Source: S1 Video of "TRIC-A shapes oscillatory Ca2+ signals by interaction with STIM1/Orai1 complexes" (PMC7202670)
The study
The authors express TRIC-A, a cation channel of the endoplasmic reticulum (ER) membrane, in human HEK293 cells, which do not make it themselves, and test whether it affects calcium signals and store-operated calcium entry. That entry pathway uses STIM1, an ER protein that senses calcium inside the ER, and Orai1, a calcium channel in the plasma membrane.

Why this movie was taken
It is part of the experiments comparing where STIM1 and TRIC-A are before and after ER calcium is depleted. HEK293 cells coexpress YFP-STIM1 (left panel) and TRIC-A-mCherry (right panel); both panels are greyscale and show the same field. Imaging is by TIRF, which shows only fluorescence close to the coverslip, at or near the plasma membrane. In the related figure, ER calcium is depleted with 100 µM carbachol plus 30 µM BHQ (a blocker of the ER calcium pump); the moment of addition is not marked. The methods give one image every 5 s, at 37 °C; the movie has 108 frames, no clock and no scale bar.

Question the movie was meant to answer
Does the distribution of STIM1 or TRIC-A near the plasma membrane change when ER calcium is depleted, and how do the two proteins compare?

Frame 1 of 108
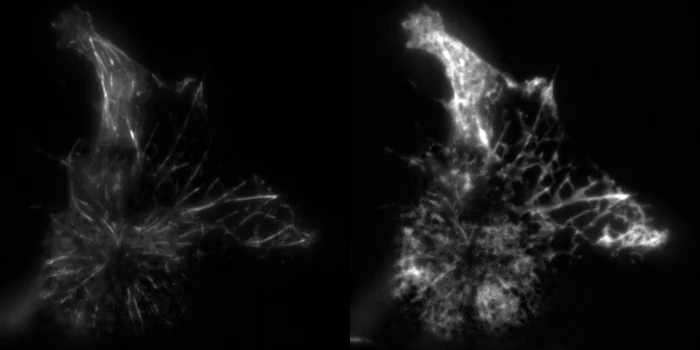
The field probably holds one spread HEK293 cell, because unbroken ER and STIM1 tracks join its elongated arm, broad body and side extension. It carries two ER membrane proteins that we can see only where the ER lies close to the coverslip-facing plasma membrane. STIM1 senses ER calcium: with stores full, its luminal domain binds calcium and the protein stays inactive. In other work, resting STIM1 also binds EB1 at growing microtubule ends. When calcium leaves, STIM1 oligomerises, extends its cytosolic part and is trapped at ER–plasma membrane junctions, where it opens Orai1. TRIC-A is a cation channel thought to carry potassium counter-current that balances the charge of calcium release. Carbachol, acting through IP3 receptors, plus BHQ, which stops SERCA refilling, will empty the store and test whether TRIC-A relocates with STIM1.

The stores are probably still full. YFP-STIM1 lies in thin streaks that radiate through the broad body and run lengthwise along the arm, as expected of microtubule-associated STIM1, with no field of junctional puncta. TRIC-A-mCherry fills the ER more evenly: it outlines tubules and open polygons in the thin periphery and denser ER beneath the body and arm. The two share many bright strands, as proteins of one continuous membrane would, so this overlap does not by itself show binding.

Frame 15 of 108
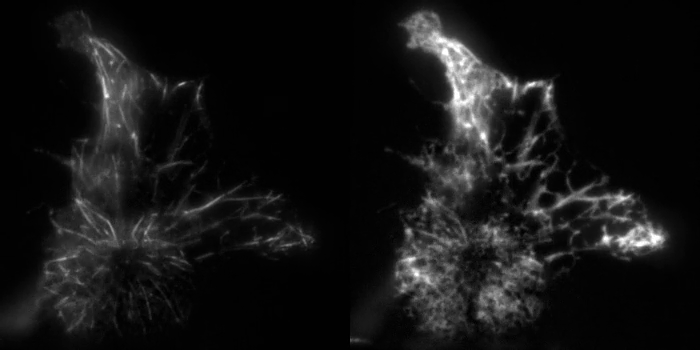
The stores still appear full: over about 70 s, assuming 5 s per frame, STIM1 stays in streaks and gathers into no field of junctional puncta. The streaks are redrawn, though. Those in the broad body shift and stand out more sharply around its centre, and the long strand in the side extension breaks up into shorter pieces. This turnover fits STIM1 following growing microtubule ends, which in other work lets it pull out ER tubules (PMC7090928), but microtubules are not labelled here.

The ER itself is remodelling. In the thin region between the arm and the side extension, TRIC-A tubules shift, join and leave open polygons, and a new crosswise strand there contains STIM1 too, so both proteins ride the same moving membrane. The dense TRIC-A patch near the base of the arm shrinks, probably because ER there spreads or lifts out of the TIRF layer. This is the resting motion against which any depletion response must be judged.

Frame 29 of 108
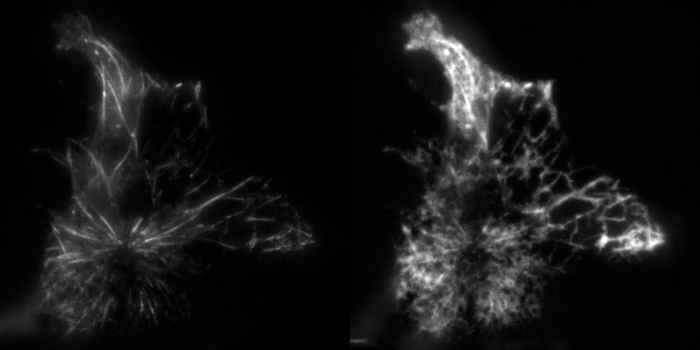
STIM1 is still behaving as it does with full stores: about 70 s on, it lies along filaments and no field of puncta has formed. Its tracks have become longer and clearer. At the base of the elongated arm, where STIM1 was mostly diffuse, curved, crossing strands build up gradually in the second half of the interval. In the broad body the streaks converge more distinctly on one central point, which suggests microtubules radiating from an organising centre. Growth or bundling of microtubules, or their settling closer to the coverslip, could each sharpen these lines.

TRIC-A continues to follow the overall ER. Between the arm and the side extension, a crosswise strand gives way to a branched, star-shaped ER node, while the tubules around it reconnect. STIM1 shows only short streaks there, and TRIC-A matches its new crossing strands only in part. The two proteins therefore share the ER but are not distributed alike within it, even before any visible depletion response.

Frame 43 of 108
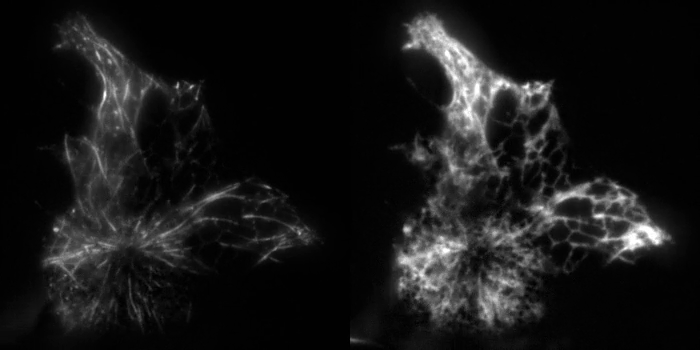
STIM1 is still mainly bound along filaments, so there is no clear sign that the stores have emptied. The first hint of change comes late in the interval: from about frame 40, small STIM1 dots appear among the strands of the elongated arm and at the outer edge of the broad body. They could be early oligomers reaching ER–plasma membrane junctions, or just microtubule-tip comets and ER seen end-on. They are too few to call, and only persistence and spread would mark depletion. Meanwhile the crossing STIM1 strands at the arm's base partly come apart, so that filament array was temporary.

The clearer change is in ER shape. Beside the side extension, TRIC-A tubules that ended freely join neighbours and close into polygons, and the star-shaped node opens into a mesh. Such closure usually reflects tubule fusion, by atlastins in other work. TRIC-A also fills in at the arm's base and in the side extension, probably as ER moves into the TIRF layer. TRIC-A has no field of puncta, but it is bright at several of the STIM1 dots, most clearly one at the body's edge, so any early STIM1 clusters already lie on TRIC-A-bearing ER.

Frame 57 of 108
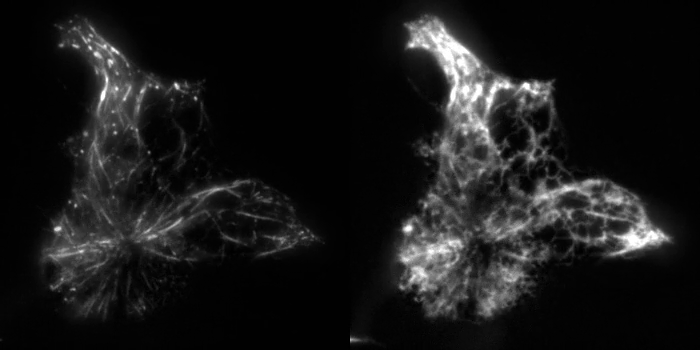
STIM1 has probably begun to respond to a fall in ER calcium. The few dots I left uncalled at frame 43 persist and are joined steadily by more: they build up first in the upper part of the elongated arm, then lower down it and along the broad body's outer edge, and they are still multiplying at frame 57. In the upper arm their number roughly doubles from frame 45 to 57. That persistence and spread fits STIM1 oligomers being trapped at ER–plasma membrane junctions better than passing microtubule-tip comets. The rise is gradual and STIM1 still fills the radial tracks, so depletion may be partial, or only some STIM1 has yet left the microtubules. The crossing strands at the arm's base have largely been replaced by new tracks.

Most TRIC-A stays in a continuous network whose meshes keep rearranging, with denser ER spreading between the body's centre and the side extension. It is not excluded from the new clusters, however: in the upper arm TRIC-A brightens into spots where STIM1 dots form, and its local contrast at the dots present by frame 57 is about twice what it was at those places 60–90 s earlier. The TRIC-A spots are simply harder to see against bright surrounding ER. The whole ER moving closer to the plasma membrane, or some YFP bleed-through, could add to them.

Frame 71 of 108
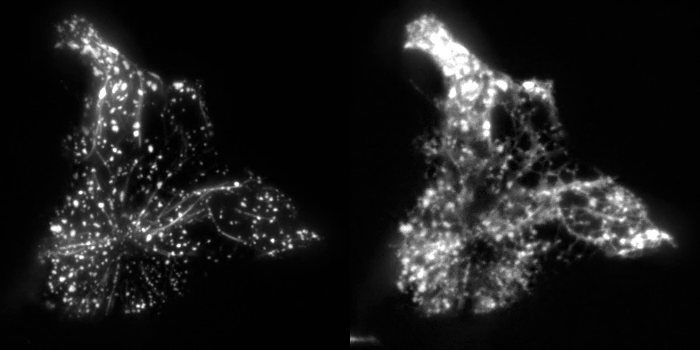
STIM1 now shows the full store-depletion response. Over about 70 s its round dots rise roughly fivefold: they grow in the elongated arm, and from about frame 61 they fill the broad body, the thin mesh and the side extension at nearly the same time. STIM1 signal near the plasma membrane rises by about a third, and many filaments fade as the puncta brighten, which fits oligomers leaving microtubules and deeper ER to be trapped at junctions, where they can gate Orai1. Some radial and long curved tracks persist, so the transfer is incomplete.

TRIC-A changes at the same places and at about the same time. The spotting that began in the arm now spreads through the body, thin mesh and side extension, and at single junctions TRIC-A reaches half of its rise no later than STIM1 does. It also keeps a continuous network, so its shift is less complete. STIM1 tethering may draw ER, with its resident TRIC-A, deeper into the TIRF layer; selective recruitment is also possible, and overlap alone cannot separate them or exclude some YFP bleed-through.

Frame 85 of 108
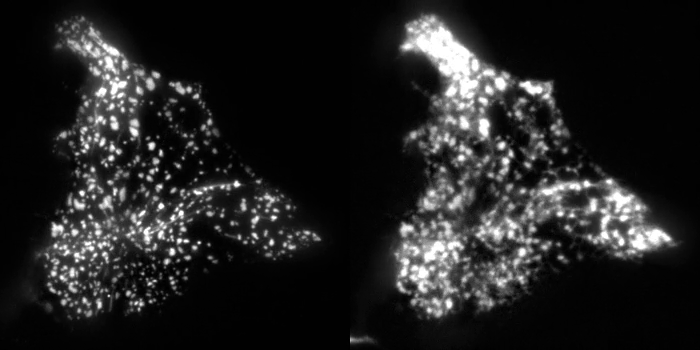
STIM1 is completing its move from microtubules to ER–plasma membrane junctions. The long tracks in the elongated arm and the curved one in the side extension fade or break into dots, mostly by about frame 80. About two thirds of the puncta hold their place, as tethered ER should; many widen into patches while new ones fill gaps. In other work STIM1 clusters enlarge this way after depletion as cortical ER expands, through STIM1's lysine-rich tail and even when cytosolic calcium is clamped (PMC4406124). Some radial tracks and the beaded strand toward the side extension remain.

TRIC-A now follows more completely. Between the arm and the side extension, its polygonal tubules thin as spots brighten, many where STIM1 patches lie; only scraps of mesh remain. Junctional ER expanding at the expense of tubules could carry TRIC-A passively; binding to STIM1 is possible, as is ER fragmentation under high cytosolic calcium. Bleed-through cannot explain most of it: a few bright STIM1 puncta have almost no TRIC-A peak, and TRIC-A is brightest at the arm's tip, where STIM1 puncta are small and relatively dim.

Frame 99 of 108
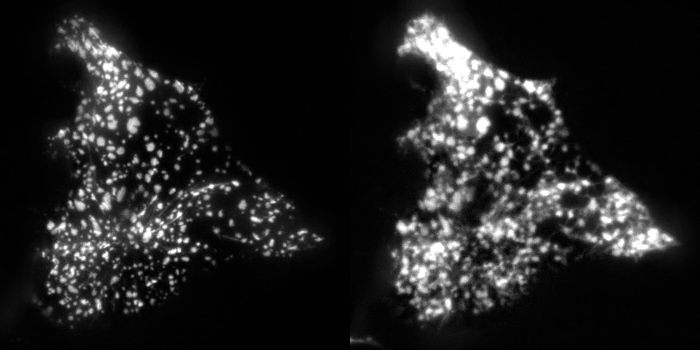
The stores most likely remain empty, and the STIM1 response is levelling off rather than reversing. The number of puncta and the STIM1 signal near the plasma membrane barely change, as expected while BHQ blocks SERCA refilling. The main change is slow growth: STIM1 patches in the elongated arm widen and round up, and most puncta hold their place, consistent with junctions enlarging or neighbouring ones merging. Fine streaks still run obliquely from the broad body's centre, so some STIM1 probably stays on microtubule-associated ER.

TRIC-A continues to shift from tubules to spots. The beaded strand toward the side extension thins into separate beads, and the mesh beside it loses more of its links. The largest TRIC-A spot in the arm rounds up at the same place as its STIM1 partner, which suggests both mark one remodelling ER patch, though some bleed-through could add to the match. From about frame 94 TRIC-A also shows oblique streaks near the body's centre, so not all its ER is junctional. Co-clustering is sustained, but binding remains untested.

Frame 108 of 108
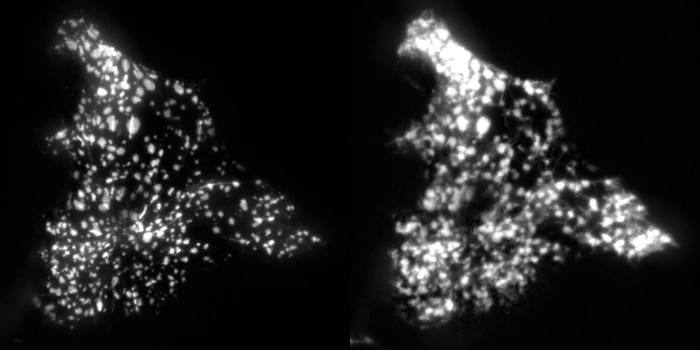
STIM1 holds its store-depleted state to the end: over about 45 s, more than four fifths of the puncta stay in place, with no return to the full-store pattern of tracks, as expected if the ER cannot refill. Residual filament-associated STIM1 keeps reorganising. Many fine oblique streaks near the broad body's centre give way to rounder puncta and a few short, bright rods, and thin bright lines appear beside or across large patches in the elongated arm. These may be microtubule-associated ER skirting junctions, or STIM1-rich ER folds. The central rods have only weak TRIC-A counterparts, so bleed-through cannot dominate that panel.

TRIC-A spots also persist, many with STIM1, while its central streaks weaken without vanishing. Fine TRIC-A threads still link spots and keep rearranging, which argues against wholesale ER fragmentation. Overall, both proteins redistribute near the plasma membrane: STIM1 from tracks to discrete puncta, TRIC-A from a network to largely overlapping clusters set in remaining ER. Whether TRIC-A binds STIM1 or rides with remodelled ER remains open.

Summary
STIM1 reports ER calcium by where it sits. With stores full, it stays inactive on ER that follows microtubules; when calcium falls, it oligomerises and is trapped at ER–plasma membrane junctions, where it can open Orai1. TRIC-A, a cation channel in the same membrane, probably supplies counter-current during calcium release.

For about the first 3.3 min (frames 1–40, at 5 s per frame), STIM1 lay along shifting tracks while TRIC-A filled a constantly remodelling ER network, in what is probably one spread cell. STIM1 dots appeared at about frames 40–43 (3.3–3.5 min), built up first in the elongated arm, and then multiplied steeply throughout the cell over about frames 61–71 (5.0–5.8 min), most likely because the stores had emptied. TRIC-A formed spots at the same places over the same period, in the arm by frame 57. By frame 85 (7 min) puncta had widened, and most STIM1 tracks and much of the TRIC-A mesh were gone. Both patterns persisted to frame 108 (8.9 min), as expected with SERCA blocked.

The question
Both distributions change. STIM1 moves from tracks (frames 1, 29) to discrete puncta, which begin by frame 57 and fill the cell by frame 85. TRIC-A moves from a network to clusters, nearly all where STIM1 is enriched (frames 85, 108), with no measurable delay but less completely: it keeps threads and diffuse ER signal to the end.

The study's companion movie (S2 Video) gives a useful comparison: in a cell shown for TRIC-A-mCherry alone, TRIC-A stays a mesh with no lasting rise in spots. TRIC-A clustering therefore probably depends on the added STIM1 rather than on depletion by itself, although that is one cell with no independent readout of its calcium, and it cannot rule out bleed-through in this movie. Here, bright STIM1 puncta with little TRIC-A show that bleed-through is at most a minor part of the match.

The movie answers clearly for STIM1 and for visible TRIC-A redistribution, but only partly for why they move together. Addition is unmarked and calcium unmeasured, so depletion is inferred. Overlap cannot separate binding from shared ER or ER drawn into the TIRF layer.

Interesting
1. TRIC-A gathers at the same junctions as STIM1 and at the same time: across 213 puncta, half-rise differed by a median of about one frame, with TRIC-A if anything first. STIM1 and its TRIC-A-bearing ER may arrive as one unit. I am confident there is no long TRIC-A delay, unsure of the mechanism. Test: follow both at single junctions beside an inert ER marker, with colours swapped, and repeat in STIM1-null cells.

2. The peripheral TRIC-A mesh thins as patches widen (frames 57–85). Junctions may grow by taking up tubular ER; in other work STIM1 clusters enlarge even with cytosolic calcium clamped, and need STIM1's lysine-rich tail (PMC4406124). Calcium-driven remodelling is an alternative. I am confident of the change, not its cause. Test: use a luminal ER marker and volume imaging, and deplete with a STIM1 mutant that lacks that tail.

3. STIM1 rods and fine lines persist or form near puncta after depletion (frame 108). Some STIM1 may remain on microtubule-associated ER, or fill ER folds. I am confident they exist, unsure what they are. Test: label microtubules, add nocodazole, or use an EB1-binding mutant.

